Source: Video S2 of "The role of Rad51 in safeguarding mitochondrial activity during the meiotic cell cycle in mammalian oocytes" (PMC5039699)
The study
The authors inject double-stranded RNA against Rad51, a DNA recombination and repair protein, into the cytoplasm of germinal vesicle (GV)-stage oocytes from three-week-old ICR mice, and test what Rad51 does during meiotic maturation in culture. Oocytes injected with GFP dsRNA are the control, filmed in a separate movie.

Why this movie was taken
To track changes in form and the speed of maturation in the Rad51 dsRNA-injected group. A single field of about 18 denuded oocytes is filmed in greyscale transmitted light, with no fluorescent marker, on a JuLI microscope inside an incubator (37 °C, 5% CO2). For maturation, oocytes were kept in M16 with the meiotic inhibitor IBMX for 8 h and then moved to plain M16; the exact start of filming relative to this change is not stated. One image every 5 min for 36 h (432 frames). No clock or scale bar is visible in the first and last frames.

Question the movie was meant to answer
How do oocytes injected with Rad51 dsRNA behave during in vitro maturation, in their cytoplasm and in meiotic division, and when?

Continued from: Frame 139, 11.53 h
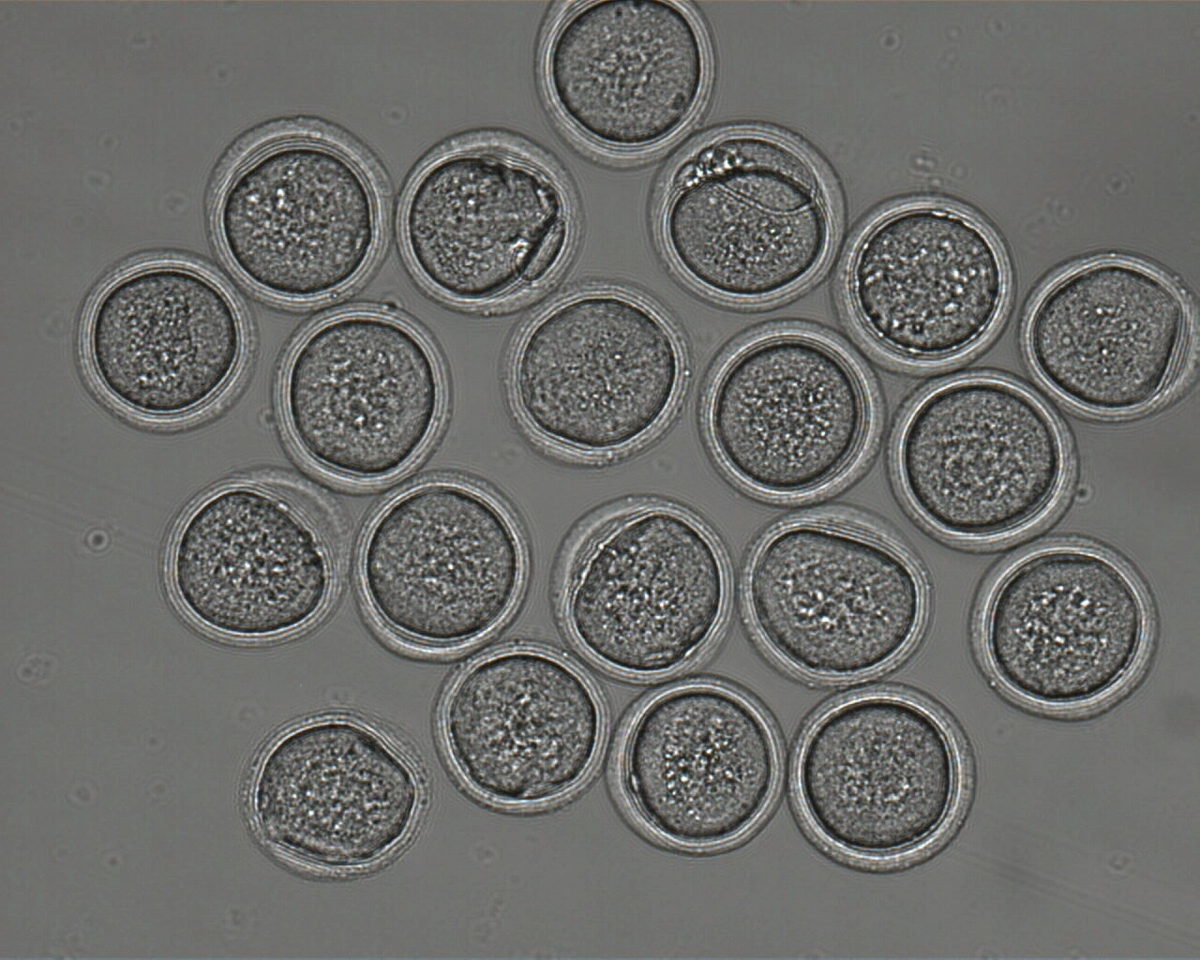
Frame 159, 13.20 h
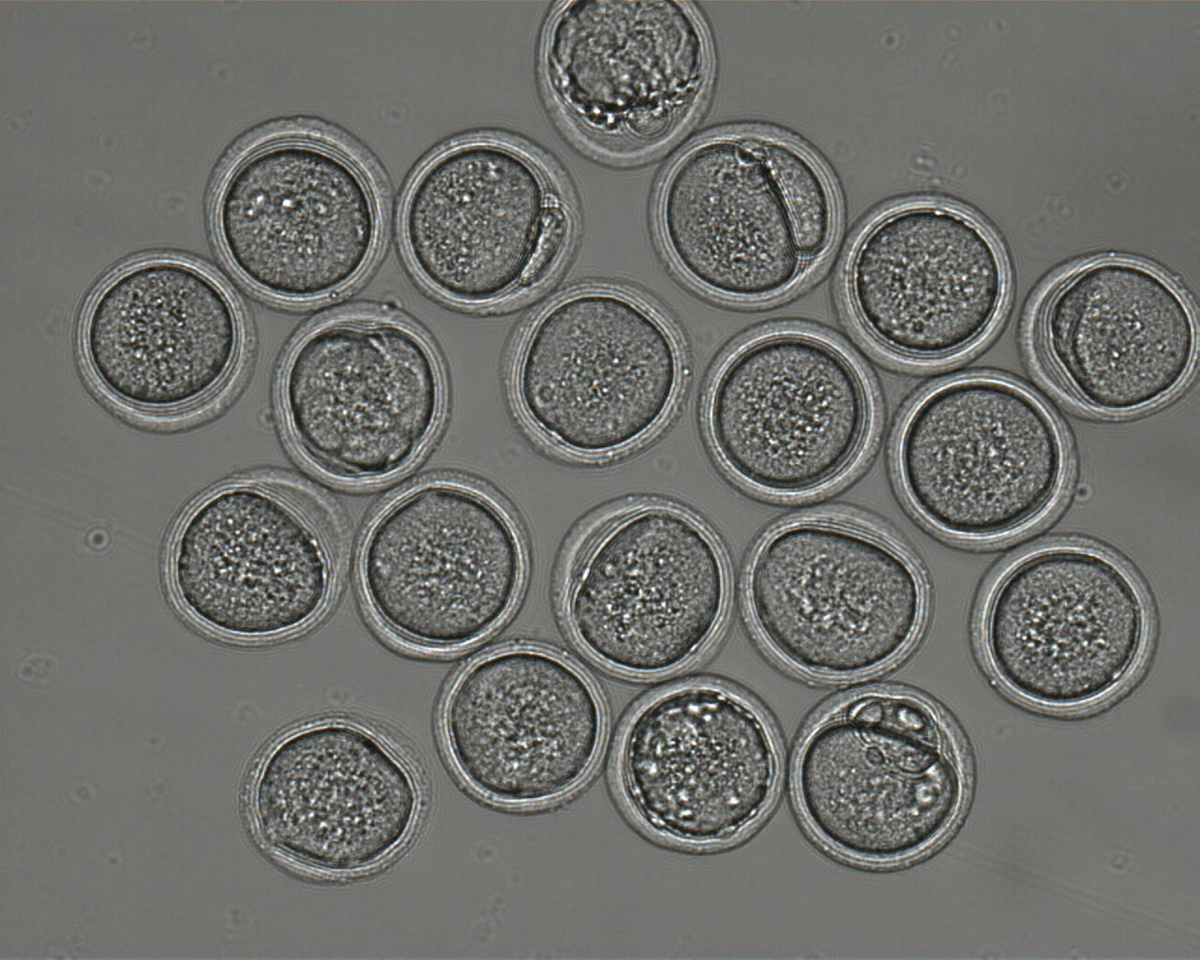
More oocytes now enter a violent cortical episode, 11–13 h after GV breakdown, so eight of 20 have started by 13.20 h. The lowest-row right oocyte becomes coarse by 12.11 h, is cut by folds and blebs by 12.36–12.61 h, then draws into a smoother body beneath a cap of refractile fragments by 13.20 h. The topmost oocyte raises one small rounded bud at 12.70 h, then folds deeply and pulls back from its zona from 12.95 h. The second-row oocyte toward the left turns lobed by 12.8–13.2 h, the middle lowest-row oocyte blebs over its whole surface from 12.95 h, and the far-right one begins to indent at 13.20 h. The central oocyte flattens from 11.8 h, forms two indentations around a bulge at 12.61 h and is round by 12.95 h, perhaps an aborted furrow, although rotation could hide a product.

The two earlier upper-row oocytes regain smooth outlines beside their separated pieces; the right-hand piece is large and granular, the left-hand one nearer polar-body size. Anaphase actomyosin contraction probably drives these episodes, because they begin with local bulges and end in recovery. In the control, the cortex stays mostly smooth while one polar body emerges, usually hours earlier, so this spread-out blebbing looks abnormal. A Rad51 cause is plausible but spindles are unseen.

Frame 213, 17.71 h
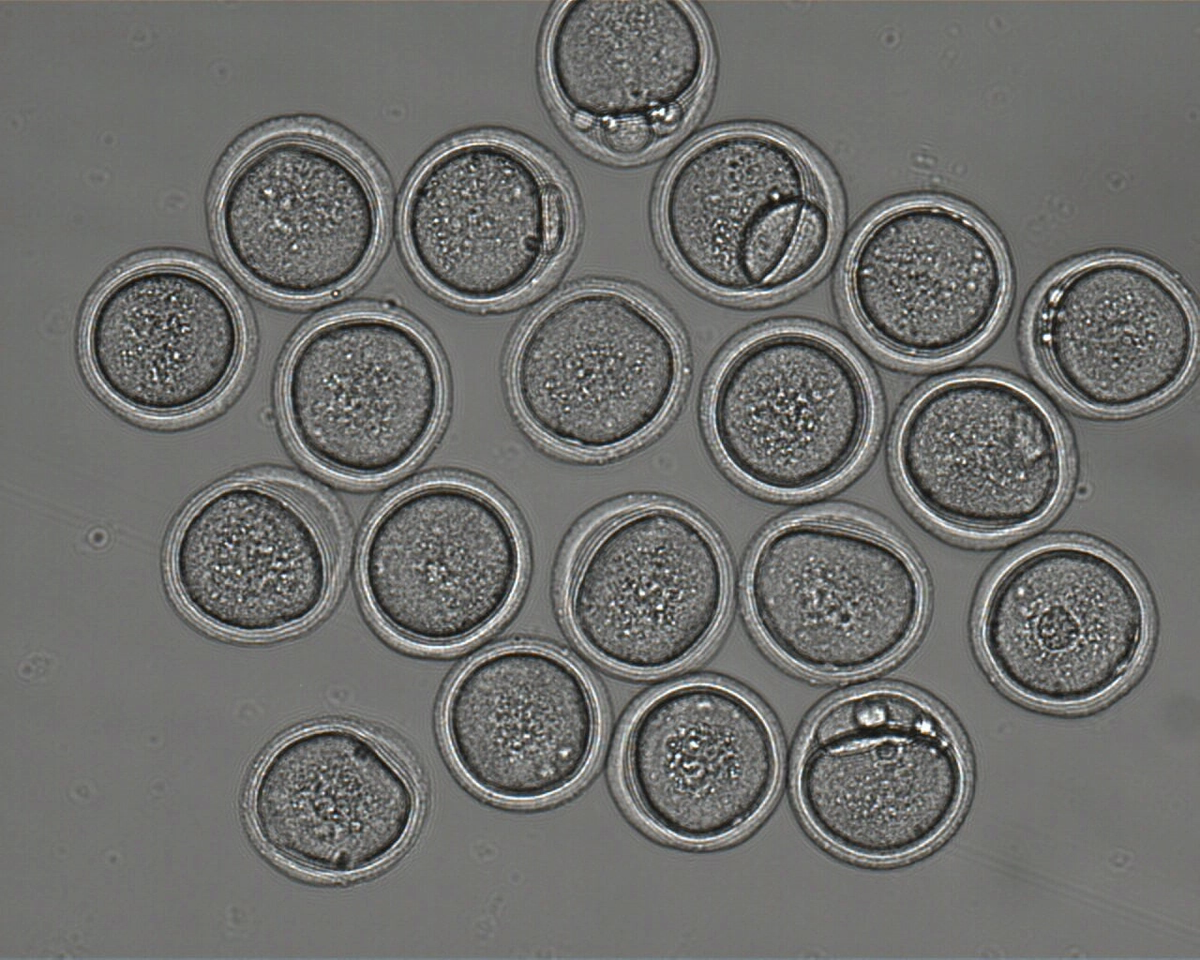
The oocytes keep passing one by one through the same upheaval, and all recover a smooth outline, so this is a contractile episode rather than death. By 17.71 h, 14 of 20 have gone through it, with onsets from about 9.6 to 15.5 h and a median near 13.0 h. In the GFP dsRNA control, division begins at a median near 8.6 h if its frame interval is the same.

The products differ. The far-right oocyte is deeply cleft at 13.95 h and cuts off a round granular body, which fades by 16.20 h and leaves refractile remnants. The oocyte below and left of it blebs at 15.6–16.5 h and shows a round body at 16.62–16.79 h that is gone five minutes later, followed by a pale cortical patch. The lower far-right oocyte raises an arc-shaped bulge near its cortex at 15.1–15.4 h, which closes into a ring by 15.6 h; the whole surface then blebs until 16.8 h and the ring remains. This looks most like a polar body pinched off and seen end-on, as in some control oocytes, though organelles around a spindle remain possible. The right-hand upper-row piece rounds up, and the topmost oocyte keeps a small rounded body beside fragments.

The middle-row oocyte right of centre blebs at 14.5–15.0 h and, like several others, recovers with no clear product. Six oocytes never contract, perhaps arrested in meiosis I.

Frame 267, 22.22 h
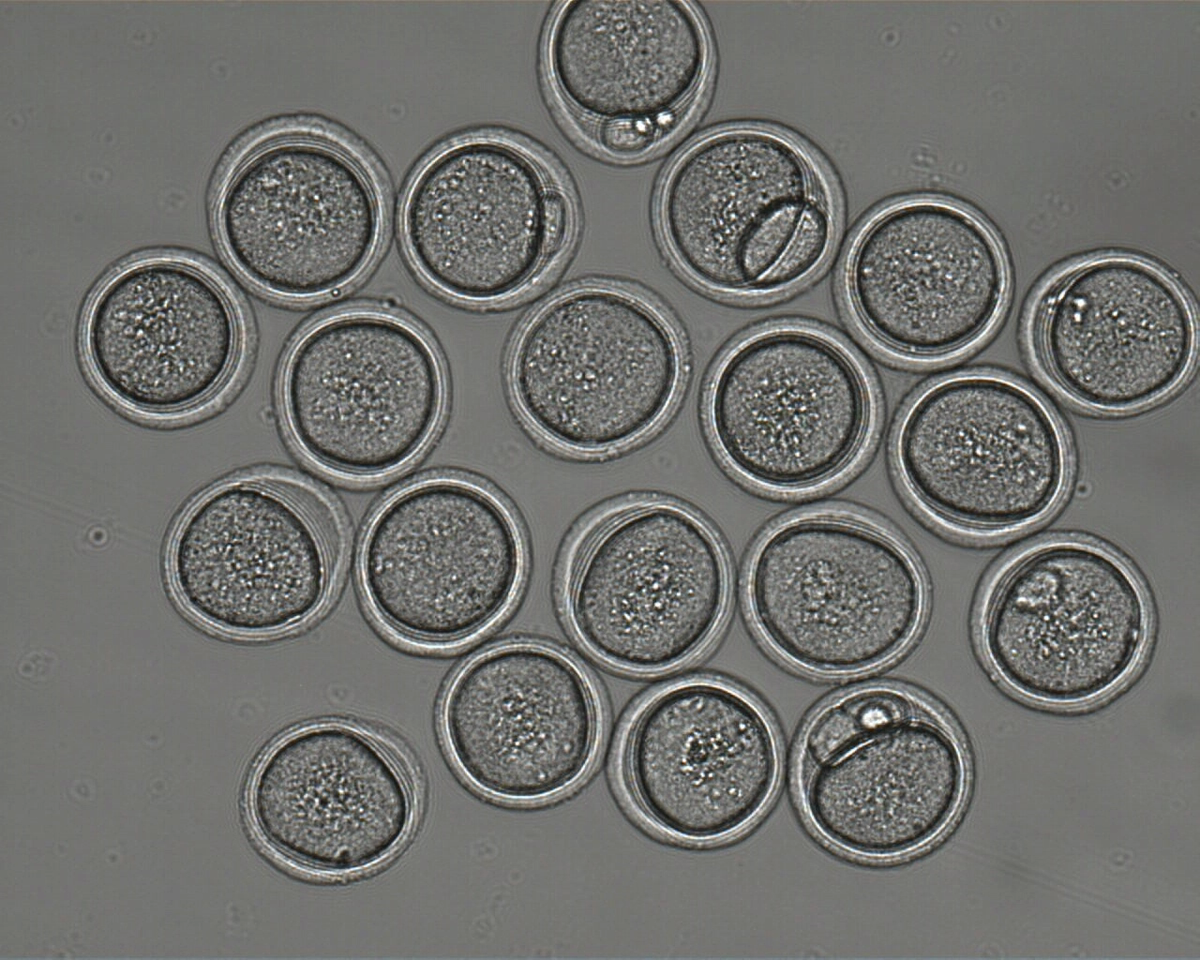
The oocytes are now quiet and rounding up, and the clearest change is that the lower far-right one displaces its ring-bounded body. The ring lies centrally at 17.71 h, reaches the cortex by 18.4–19.3 h, appears in profile as a lens between oocyte and zona at 19.5–21.1 h, and overlies the oocyte again as a granular disc by 21.5–22.22 h. The ring dates from this oocyte's contraction at 15–17 h, and a control polar body likewise passes from a lens in profile to a disc seen end-on. So a polar body carried round by rotation fits better than a new division. A spindle migrating to the cortex and dividing about 20 h after GV breakdown cannot be excluded without DNA or tubulin labelling.

Elsewhere the separated pieces consolidate. The lowest-row right oocyte's cap loses most of its refractile droplets, keeping one main droplet beside a pale granular compartment that becomes clear from about 20.7 h. The topmost oocyte's fragments become fewer around its small rounded body. The oversized right-hand upper-row piece persists, as does the left-hand one's flatter, polar-body-sized piece. In the middle lowest-row oocyte, coarse organelles stay clumped centrally, perhaps reflecting poor cytoplasmic organization.

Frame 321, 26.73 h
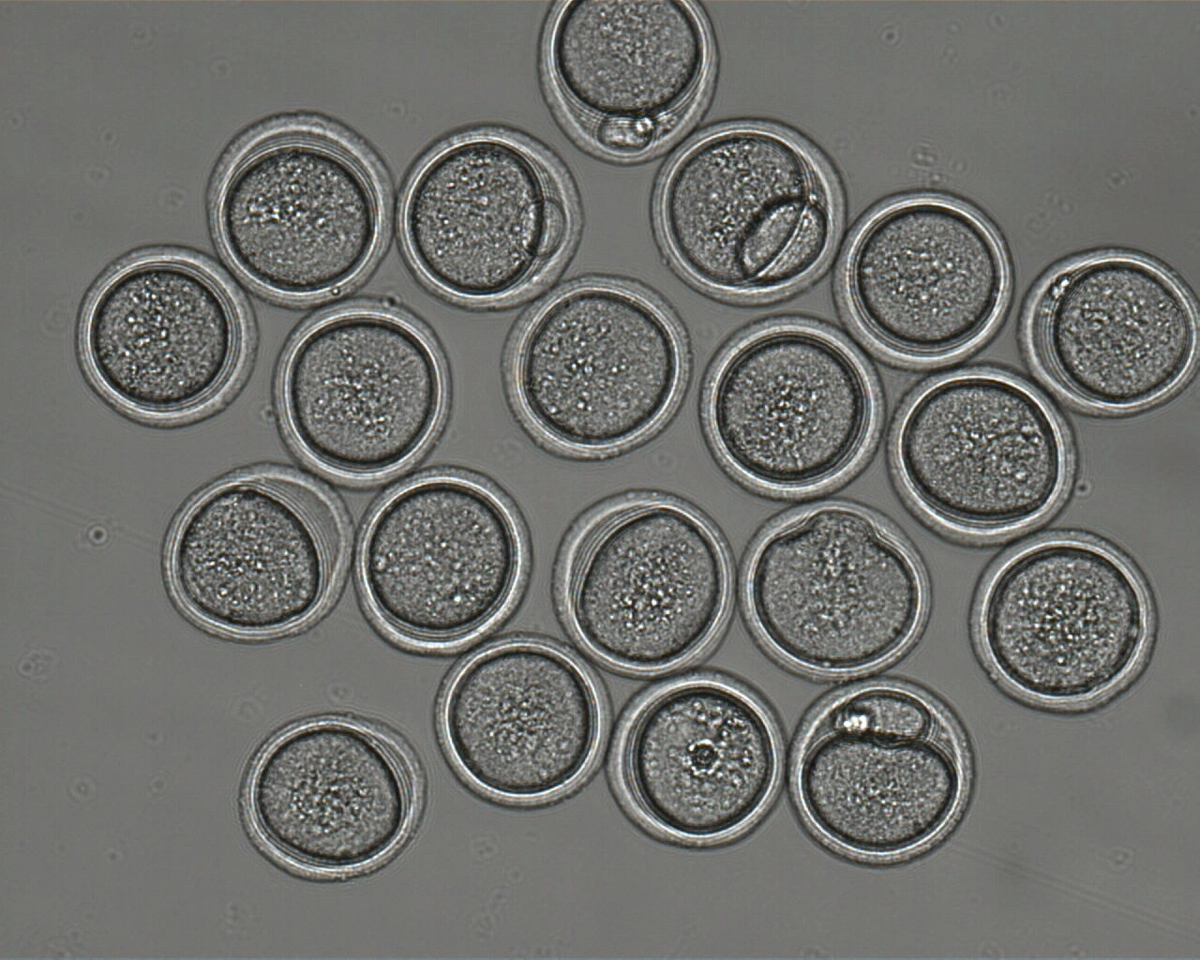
The middle-row oocyte right of centre, which had already blebbed and recovered at 14.5–15.0 h, makes a second, very late attempt at division, about 22–23 h after GV breakdown, but does not finish it. Its central organelle patch becomes a streak reaching toward the upper cortex by 22.97 h, the cortex there creases at 23.4–23.7 h, and a knob protrudes by 24.3–24.5 h. The knob then widens and flattens into a broad shoulder by 26.73 h, still continuous with the oocyte. Probably a spindle lay near the cortex and induced a bulge, but the contractile ring failed to close. Whether this is a delayed meiosis I or a later event after a failed first division cannot be told without chromosomes.

The lower far-right oocyte's granular body shifts over the oocyte and fades by 25.98 h. If it is a polar body, it has either turned out of view or broken down; a bulge that was reabsorbed is less likely, because the body had looked separate in profile.

In the middle lowest-row oocyte, organelles tighten into a ring, perhaps around a vacuole or spindle. Most others stay quiet. The control movie is shorter than this, so whether such late attempts also occur without Rad51 knockdown is unknown.

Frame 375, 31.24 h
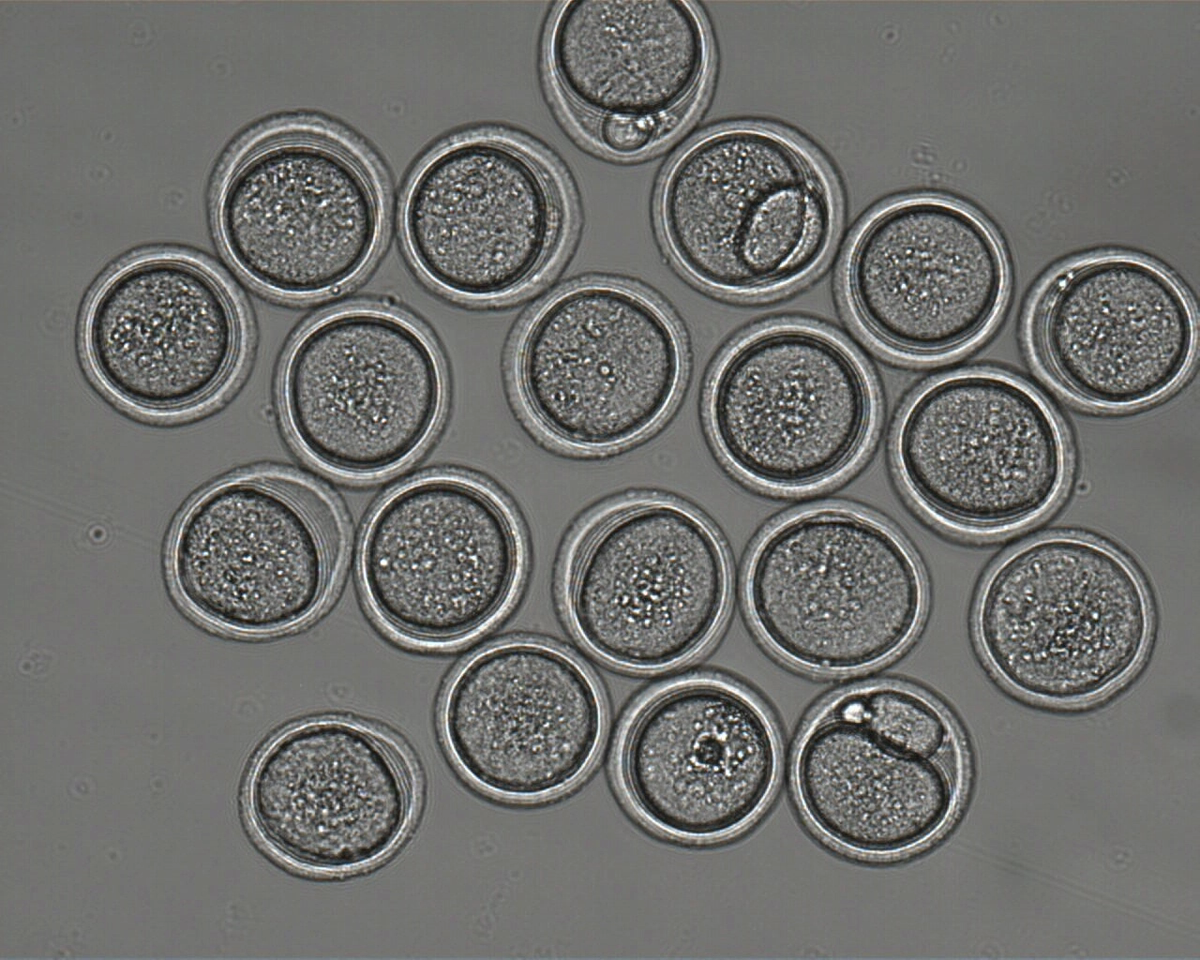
The middle-row oocyte right of centre abandons its late division: its shoulder sinks, the organelle streak beneath it disperses from 28.23 h, and the cortex is nearly round by 30.49–31.24 h. No polar body is left visible, so cytokinesis probably regressed, perhaps because the contractile ring never closed or the spindle signal sustaining it was lost.

The lower far-right oocyte contracts again, about 27 h after GV breakdown. Smooth at 27.48 h, it is deeply folded around coarse organelles at 28.23 h, still indented at 28.98 h and smooth again by 30.49 h, without a clear product. This is its second whole-cell contraction; a late cell-cycle oscillation or parthenogenetic activation are possible, but no nucleus or spindle can be seen.

The polar-body-sized piece beside the left-hand upper-row oocyte is a round, clear body in profile until 29.07 h and has vanished five minutes later. Loss this abrupt favours lysis over slow reabsorption or rotation, and it shows that a separated product can disappear and leave an oocyte looking undivided. The right-hand oocyte's oversized piece persists. Cortical contractility thus outlasts normal maturation, while lasting products stay rare.

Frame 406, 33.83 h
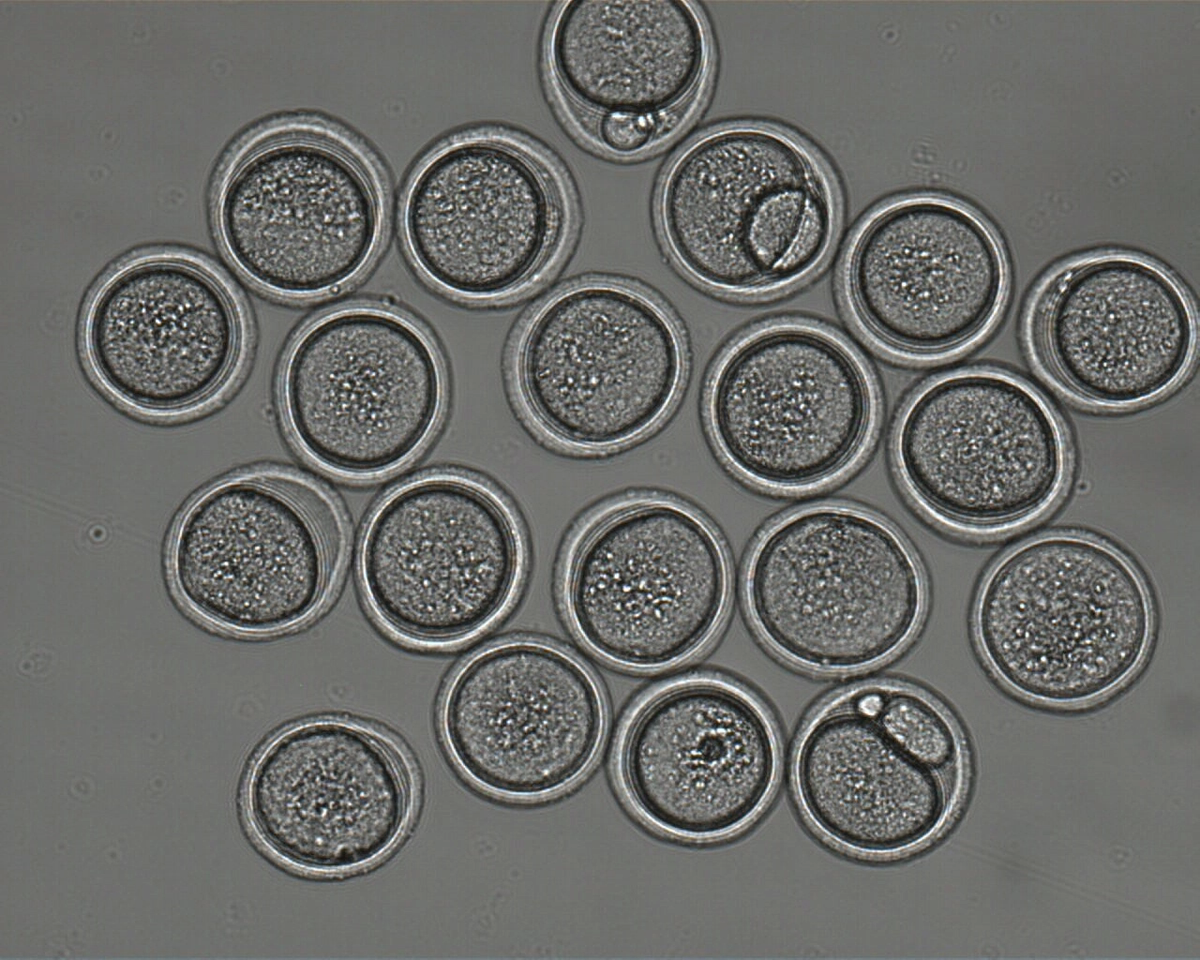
The oocytes have largely settled, about 33 h after GV breakdown: none folds, furrows or extrudes a new body, and cortical outlines stay smooth while organelles inside keep shifting. The oocyte that abandoned its late division stays round. Coarse granules gather beneath its upper cortex around 32–33 h, then fade without raising a bulge, so any remaining cortical or spindle signal was too weak to restart division, if granules alone report one.

In the middle lowest-row oocyte the organelle ring persists, but its surrounding clump loosens to one side by 33.83 h. A vacuole would explain such persistence more simply than a spindle, though neither is proven.

The lowest-row right oocyte's granular, smooth-edged body turns and compacts beside its droplet, so this oocyte, like the right-hand upper-row one, probably pinched off an oversized, polar-body-like piece. Most others lack a visible product. That fits arrest or failed cytokinesis in some, but not all: the left-hand upper-row oocyte lost its separated body at 29.15 h, so absence now does not prove that division failed.

